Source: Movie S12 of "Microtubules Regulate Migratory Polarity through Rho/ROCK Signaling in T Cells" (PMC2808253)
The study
The authors use drugs that act on microtubules, on ROCK kinases (targets of the GTPase RhoA) or on myosin II, and examine the shape, polarity and migration of human T cells, mainly the acute T lymphoblastic leukaemia line CCRF-CEM.

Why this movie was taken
It shows cells given the ROCK1/ROCK2 inhibitor Y-27632 alone (10 µM for 30 min), without a microtubule drug, for comparison with cells given other treatments. Cells sit on a dish coated with the integrin ligand ICAM-1 and are stimulated with 1 nM of the chemokine CXCL12, at 37°C. Single greyscale transmitted-light panel (phase-contrast in appearance), with no fluorescent marker. The label reads Y-27632. A white arrow is at the same image position in the first and last frames; the caption does not explain it. The printed clock runs from 0 to 23 min over 47 frames, about 30 s per frame, although the caption says 1 frame per 15 s. No scale bar is visible.

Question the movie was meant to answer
What shape do T cells take, and how do they move on ICAM-1, when ROCK is inhibited?

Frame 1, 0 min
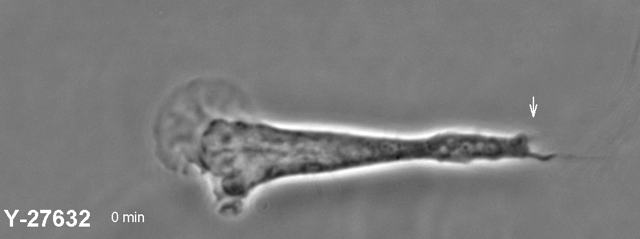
A T cell crawls by coupling two opposed actin systems. At its front, chemokine signalling through CXCR4 and Rac drives branched actin polymerisation into a thin lamellipodium, while the integrin LFA-1 grips ICAM-1. At its rear, RhoA activates ROCK, which raises myosin II activity by phosphorylating its light chain and inhibiting the phosphatase that would reverse this. The resulting contraction normally helps peel off adhesions and pull up the short tail, the uropod. Y-27632 blocks ROCK, so the experiment asks whether the cell can still polarise, advance and retrieve its rear.

This cell is already strongly polarised: ROCK activity is evidently not needed to keep a distinct front and back, although one frame cannot show how this shape arose. A broad, fan-shaped lamellipodium, pale because it is so thin, spreads ahead of the thick cell body, which probably holds the nucleus; small rounded protrusions sit on one flank of the front. Behind, the body tapers into a very long tail ending in a fine thread, probably a retraction fibre still stuck to the ICAM-1. This is the shape expected if the front pulls forward while a weakly contractile rear fails to let go, but movement has yet to be seen.

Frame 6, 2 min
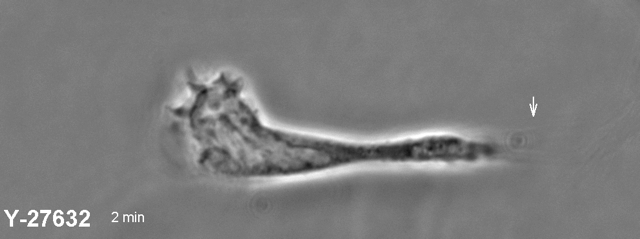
The front switches from flat spreading to ruffling. Within about half a minute the broad lamellipodium is gone, replaced by dark, thick folds and spikes that keep changing shape. Actin is probably still polymerising there, but the sheet has lost its grip on ICAM-1 and been swept up and back as ruffles, although weaker local Rac signalling could also have ended the spreading. Despite this activity, the front of the cell body advances only slightly and bulges toward one flank; a faint thin margin beside it may be a new lamellipodium.

Meanwhile the thick part of the tail draws forward by roughly a tenth of the cell's length, and granules inside it shift forward too. Its last stretch blurs and the trailing thread fades, but faint lines on the dish behind the cell fade at the same time, so a focus change may hide attachments that persist. The rear's contents can therefore be pulled forward, which partly qualifies my earlier suggestion that the rear fails to let go, but whether its end has released is unclear. Elastic recoil, pull from the body or residual ROCK-independent myosin activity could each supply the force. The cell stays elongated and polarised throughout.

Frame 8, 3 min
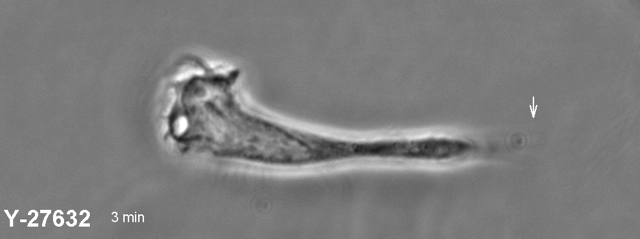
The front keeps making protrusions without gaining ground. A rounded, thin sheet swells out from one flank, then within about 30 s buckles into dark folds close to the body. Actin assembly therefore still drives the membrane outward, but the new sheet probably fails to form lasting LFA-1 attachments to ICAM-1. The faint margin that I suggested might be a new lamellipodium does not spread either: within 30 s it shrinks to a small curled rim, as a sheet rolling up into a ruffle would. Beside that spot, a dark fold then loops around a very bright oval, perhaps fluid trapped by a ruffle closing on itself, as in macropinocytosis; a simple gap between folds, or a rounded bleb acting as a lens, would look similar.

The tail keeps drawing in at a fairly even pace, by a little under a tenth of the cell's length, leaving a faint thread behind. Because the front has stalled, the cell shortens rather than travels. Steady retrieval fits gradual peeling better than a single elastic snap, although its force source remains unknown.

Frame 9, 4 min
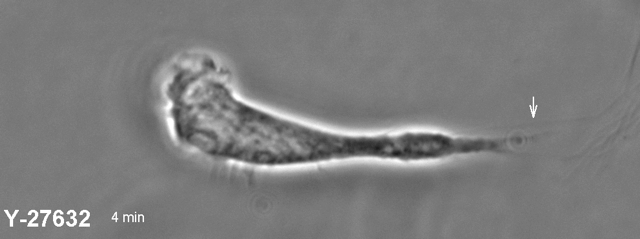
The cell's rear is still tethered. The thick part of the tail moves forward by about a twentieth of the cell's length, gathering into a swelling, but a thin stalk and fine threads continue behind it, and further faint lines fan out well beyond. Focus has shifted toward the dish, so these strands have probably come into view rather than regrown. Cytoplasm has thus drawn forward out of a tail whose end probably stayed attached, and the shortening so far overstates true release. The distant lines may be retraction fibres left along the cell's earlier path, and short strands beside the body are probably side attachments.

The front still gains no ground. Ruffles gather into a crumpled cap on one flank, while the neighbouring edge becomes smooth. The bright oval is gone. An oval outline lies nearby within the body, but a similar outline was already there at 2 min, before the bright oval formed, so it is more likely a fold or vacuole in its own right than a macropinosome made by that ruffle.

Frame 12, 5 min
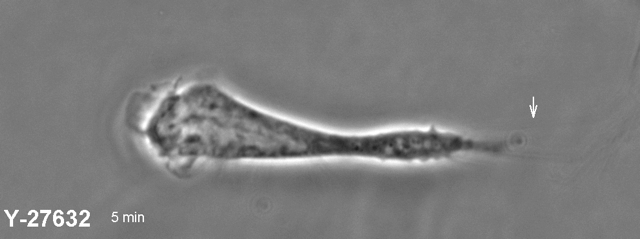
The front now gains ground for the first time, advancing by about 7% of the cell's length while the rear stays put, so the cell stretches rather than travels. Protrusion shifts from the flank to the end of the cell's long axis: the crumpled cap breaks into dark ruffles reaching forward, then the cell body rounds off behind them and moves into that space. By 5 min a thin sheet spreads ahead and a smaller one emerges at the other flank. Rac-driven actin assembly has probably moved, and some new protrusions may now grip ICAM-1 well enough to pull the body forward.

The tail's swelling lengthens and sprouts small spikes, perhaps wrinkled membrane or new filopodia, but its stalk end barely moves. This supports continuing attachment without contraction strong enough to free it. The oval outline within the body persists near the same flank and only darkens along one side by 5 min, so it is not a passing ruffle; a standing fold or a vacuole would fit.

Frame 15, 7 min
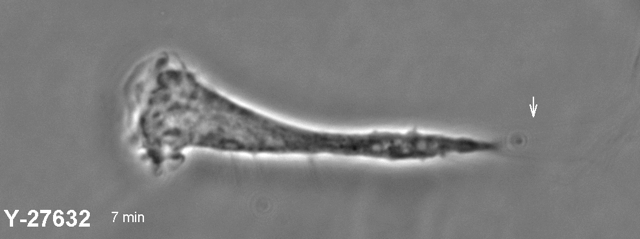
The front now spreads sideways more than it moves forward, turning the cell into a broad head on a tapered stalk. A thin sheet first wraps around the end and one flank of the front. By about 6 min it breaks into ruffles on both flanks, and the cell body widens behind them, with net forward gain of only a percent or two of cell length. Rac-driven protrusion is probably spread around much of the front edge, so its pull is divided among several directions. Weak cortical tension without ROCK could allow this, but so could patchy adhesion to ICAM-1. The advance I described at 5 min has therefore not continued.

The rear end stays essentially in place. Its swelling flattens and the stalk looks thicker and darker, suggesting that cytoplasm has redistributed within a still-tethered tail, although focus may contribute. Short strands beside the body, now clearer, support side attachments to the dish that also remain unreleased.

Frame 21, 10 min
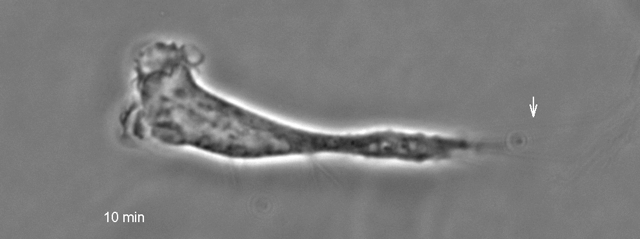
The front is trying several directions in turn without committing to any. Thin sheets appear on one flank, then at the end of the long axis, then on the first flank again, and each crumples into dark ruffles within about 30 s. Rac-driven actin assembly is therefore vigorous without ROCK, but the sheets probably do not hold ICAM-1 long enough to pull the body onward: its leading edge ends almost where it began. By 10 min the opposite flank has lost its ruffles, and the head bends toward a new ruffled lobe, perhaps the start of a turn.

The rear's contents slide forward and then partly back. Until about 9 min the thick tail retreats by roughly a tenth of the cell's length and the stalk behind it thins, reversing the thickening I noted at 7 min, while granules in the tail shift forward by about 4%. By 10 min the granules have moved back about as far and the thick part has regained about half its loss. Pale threads reach the former tip throughout, so cytoplasm is probably moving within a tail whose end is still held, with no lasting retrieval. Changing membrane tension or pull from the body could drive this, as could residual ROCK-independent myosin activity.

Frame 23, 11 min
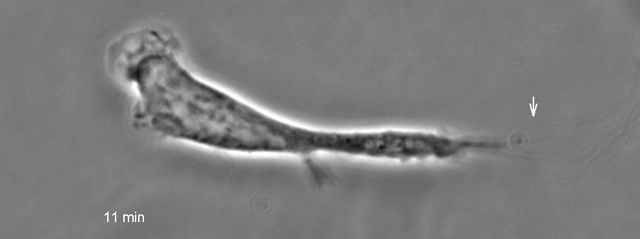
The front is now committing more of its protrusion to one lobe, supporting the turn I suggested at 10 min. Ruffles there give way to a rounded thin sheet reaching a few percent of the cell's length beyond the earlier edge, while those at the opposite corner shrink to small remnants. Rac-driven actin assembly is probably concentrating in the lobe, but the thick body behind has barely advanced, so the sheet's grip on ICAM-1 is untested.

A second site of protrusion also appears, at the narrow neck between body and tail. A dark spike grows there, then widens within about 30 s into a small fan. I had read the strands here only as side attachments; at least one site now looks actively protrusive. In other leukocytes, RhoA/ROCK and myosin help suppress protrusion along the sides, so ROCK inhibition may permit this one, perhaps where adhesion already existed.

The tail stays tethered by a darker, thin stalk, its thick part drawing forward only slightly.

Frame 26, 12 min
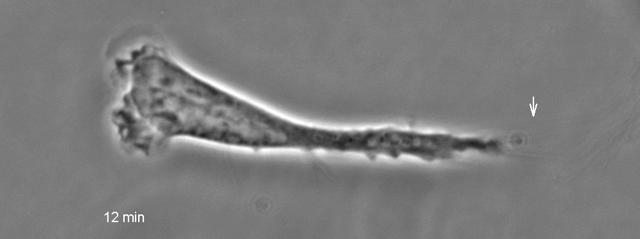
The front abandons the lobe I thought it was committing to, so the turn suggested at 10 and 11 min does not hold. Within about 30 s the lobe's thin sheet collapses into dark ruffles, while a curved fold and a faint new sheet extend across the leading end toward the opposite corner. Ruffles then occupy both corners, and by 12 min the largest are at the corner that had nearly fallen quiet. Rac-driven actin assembly has probably shifted or spread along the front, but the thick body again gains almost no ground, consistent with poor grip on ICAM-1.

The fan at the neck shrinks and is gone within about a minute, leaving faint threads. Side protrusion can therefore end with ROCK inhibited, perhaps through poor adhesion or competition with the front.

The tail's stalk thickens and darkens almost to its former tip, while granules in the tail slide rearward by about 2% of the cell's length. Cytoplasm has therefore probably flowed back into the stalk. Its end draws in by only about 2%, with fine threads still trailing, so the rear remains held; partial release of a tether that then shortens and thickens could add to the change.

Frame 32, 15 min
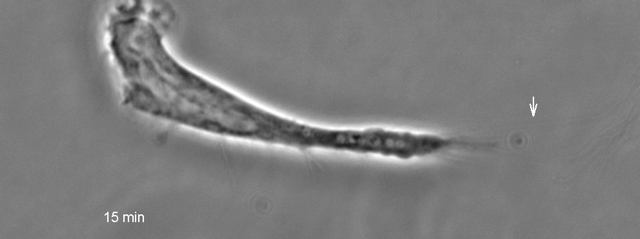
The cell finally turns: one corner of the front wins and the body follows. Ruffles at the corner that had the largest at 12 min shrink to a small dark knob by 14 min, while the other corner keeps renewing its sheets and folds. The thick body then bends toward the winner, steadily gaining nearly a tenth of the cell's length. Two Rac-driven fronts were probably competing for shared actin regulators or membrane, and protrusion there now probably grips ICAM-1 well enough to pull.

The rear draws in by roughly an eighth of the cell's length, mostly after 14 min, once the losing corner has collapsed. Forward pull and tail retrieval now coincide, so the body genuinely moves, although threads still reach back toward the former tip. An undivided pull may help drain the tail without ROCK, but gradual adhesion failure could also explain the timing.

The fan at the neck, which I described as gone, reappears and shrinks repeatedly, suggesting a persistent attachment site.

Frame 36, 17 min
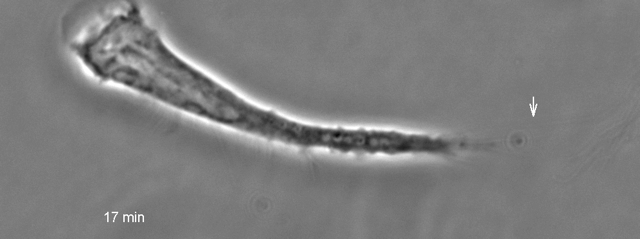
The cell steers back from its turn toward its long axis, because protrusion moves to the outer side of the winning lobe, facing away from the tail. A thin sheet appears there by 16 min and ruffled folds follow; within about 30 s the thick body rounds up behind them. The folds then crumple, but the body keeps its ground and a fresh rounded sheet covers the end by 17 min. Rac-driven actin assembly has probably relocated, and new LFA-1 attachments now probably hold well enough to pull. The old losing corner is absorbed into a straighter flank.

The front gains roughly 8% of the cell's length along the axis, yet the tail's thick end barely moves and its threads persist, so the cell stretches. This weakens my 15 min suggestion that an undivided pull helps retrieve the tail; gradual adhesion failure now fits better. The tail's swelling slims, probably through stretching or forward drainage of cytoplasm, consistent with a rear still tethered under ROCK inhibition.

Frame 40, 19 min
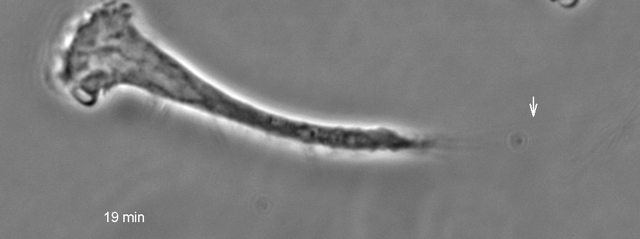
The whole cell now moves forward. By about 18 min a broad new sheet carries the front ahead, with the edge of the thick body gaining about 3% of the cell's length. Over the interval the tail's thick end draws in by roughly a tenth, more than the front gains, and its granules move forward as well, while the wide part of the body shifts forward and leaves a longer, slimmer neck. Forward pull after the stretching I described at 17 min may have helped load the rear attachments until some gave way. Fine threads still reach back from the tail, so retrieval without ROCK remains incomplete.

Protrusion also returns near where the losing corner had been absorbed. A rounded sheet appears there, crumples into dark folds within about 30 s, then forms a dark loop around a bright centre, resembling the structure at 3 min and still possibly a ruffle or bleb. With ruffles at the other corner too, the head widens again, so Rac-driven actin assembly is probably dividing once more. The side fan briefly reappears as a spike, then fades. It rises from the same spot on the dish as at 11 min, although the cell has since moved forward so that this spot now lies beside the tail; an attachment fixed to ICAM-1 probably triggers it.

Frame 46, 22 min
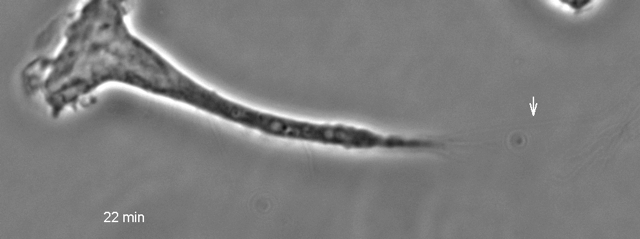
The front now divides its pull sideways, stretching the head into a T-shape while the rear stays tethered. After about 21 min, one corner pushes beyond the image edge and the thick body follows it; the opposite corner spreads a thin sheet that crumples into short ruffles within about 30 s. Rac-driven actin assembly is probably feeding both corners, and the first apparently grips ICAM-1 better. The body's leading edge gains only about 5% of the cell's length along the long axis. The dark loop vanished within about 30 s, while the oval outline beside it stretches with the second corner; a similar outline has been visible on this flank since the first minutes, so it is a lasting fold or vacuole rather than a product of the loop.

The tail's thick end draws in by roughly a tenth of the cell's length, and granules within it advance by nearly as much. The tail therefore seems to move forward largely as a unit, supporting my 19 min suggestion that some attachments gave way, and at 21 min only pale threads lie behind it. Within the next minute dark beads appear on these threads and merge into a stalk reaching back at least as far as the former thick end. Some cytoplasm has probably flowed back into a tether that never released, or the tether itself has thickened. Without ROCK, the rear thus advances but keeps hold at its end.

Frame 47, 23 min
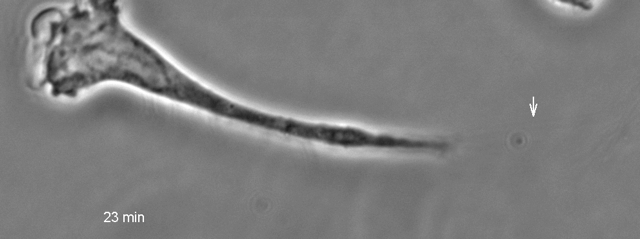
The front pulls its protrusion back from the losing corner and spreads it across the leading end. The spike and short ruffles at that corner shrink to dark stubs close to the body, while a tall, folded thin sheet now runs along the end of the head. Rac-driven actin assembly has probably shifted again, and the corner's protrusions probably lacked lasting grip on ICAM-1. The thick body gains almost no ground, so the new sheet has yet to pull.

The tail stays tethered and its contents move slightly backward. The dark stalk thickens and reaches about 4% of the cell's length further back, while granules slide rearward by 1–3% and the swelling slims without advancing. Cytoplasm is probably still flowing into the stalk, as I suggested at 12 and 22 min. The threads behind fade along with the distant lines, so a focus change, rather than release, probably explains their loss and may exaggerate the stalk's thickening.

By the end, this ROCK-inhibited cell remains polarised and protrusive, but highly elongated: its front turns and sometimes advances, while its rear follows in delayed steps. Over the whole movie the thick tail has moved forward about as far as the front, yet it still trails an attached stalk.

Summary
A crawling T cell pushes forward with Rac-driven actin assembly, grips ICAM-1 through LFA-1, and normally uses RhoA/ROCK and myosin II to retrieve its rear. With ROCK inhibited, this cell stays polarised for all 23 min, with a broad protrusive head and a very long tail. At first its thin sheets collapse into ruffles within about 30 s and the body stalls (2–4 min), probably because the sheets grip poorly. A brief advance at 5 min gives way to sideways spreading and protrusions that switch direction (7–12 min). One front corner wins by 15 min, and the body follows, bending the cell. The head advances again by 17–19 min, then widens into a T-shape at 22 min. The rear moves at different times: its thick part draws in early (0–4 min), the tail's end is held until about 13 min while cytoplasm slides forward and back, and the tail then advances by roughly 30% of the starting cell length by 21 min, largely as a unit. A stalk or fine threads persist, so it stays partly attached. The front of the thick body and the thick end of the tail each gain roughly 40% of the starting cell length, while the stalk's end gains only about 30%, so the cell ends longer mainly because of its trailing stalk.

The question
The movie answers partly. This ROCK-inhibited T cell is polarised and very elongated, with a ruffling, often broad or forked front and a slender tail (0, 11, 17 and 23 min). It moves, but haltingly: the front turns and advances, most clearly after 12 min, while the rear follows in delayed steps. Polarity and protrusion therefore continue in the inhibitor, and the long, repeatedly held tail fits impaired but not abolished retraction. In monocytes the same inhibitor also lengthens trailing ends, apparently where adhesion is strong (PMC4848558). In the paper's control movie, T cells are mostly shorter with short tails, although one also forms a broad, forked head on a narrowing tail, so that front shape is not unique to ROCK inhibition. The cell was already elongated at 0 min, so the movie does not show how its shape arose. It follows one cell, without a scale bar or markers for adhesion or myosin, and cannot establish cause, typical behaviour or true speed.

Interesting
1. Protrusion alternates between front corners (10–15 and 19–23 min), and the body turns after one wins. Competing Rac-driven fronts could share limited actin regulators or membrane. The switching is clear, the mechanism speculative. Test: image a Rac activity reporter and F-actin with and without Y-27632, then locally photoactivate Rac at the losing corner.

2. Tail contents slide forward and back while the tail's end is held (9–12 min), the tail later advances (13–21 min), and a dark stalk then refills behind it (22–23 min). Attachments may fail stepwise without ROCK. In T cells on ICAM-1, calpain helps turn over rear LFA-1 adhesions, and forward pull can rupture them when calpain is blocked (PMC2994845), so either route could work here. The movements are clear, their cause is not. Test: track a cytoplasmic dye and organelles alongside TIRF imaging of LFA-1, add a calpain inhibitor or blebbistatin, or cut the stalk with a laser.

3. A fan appears and shrinks repeatedly beside the neck (11–19 min), always at the same spot on the dish, while the tail's contents move past it by about 16% of the cell's length. A fixed adhesion could locally trigger protrusion when ROCK no longer suppresses the sides. The fixed position is clear, the ROCK link uncertain. Test: image LFA-1 and Rac activity there on patterned ICAM-1, comparing fan frequency with controls.

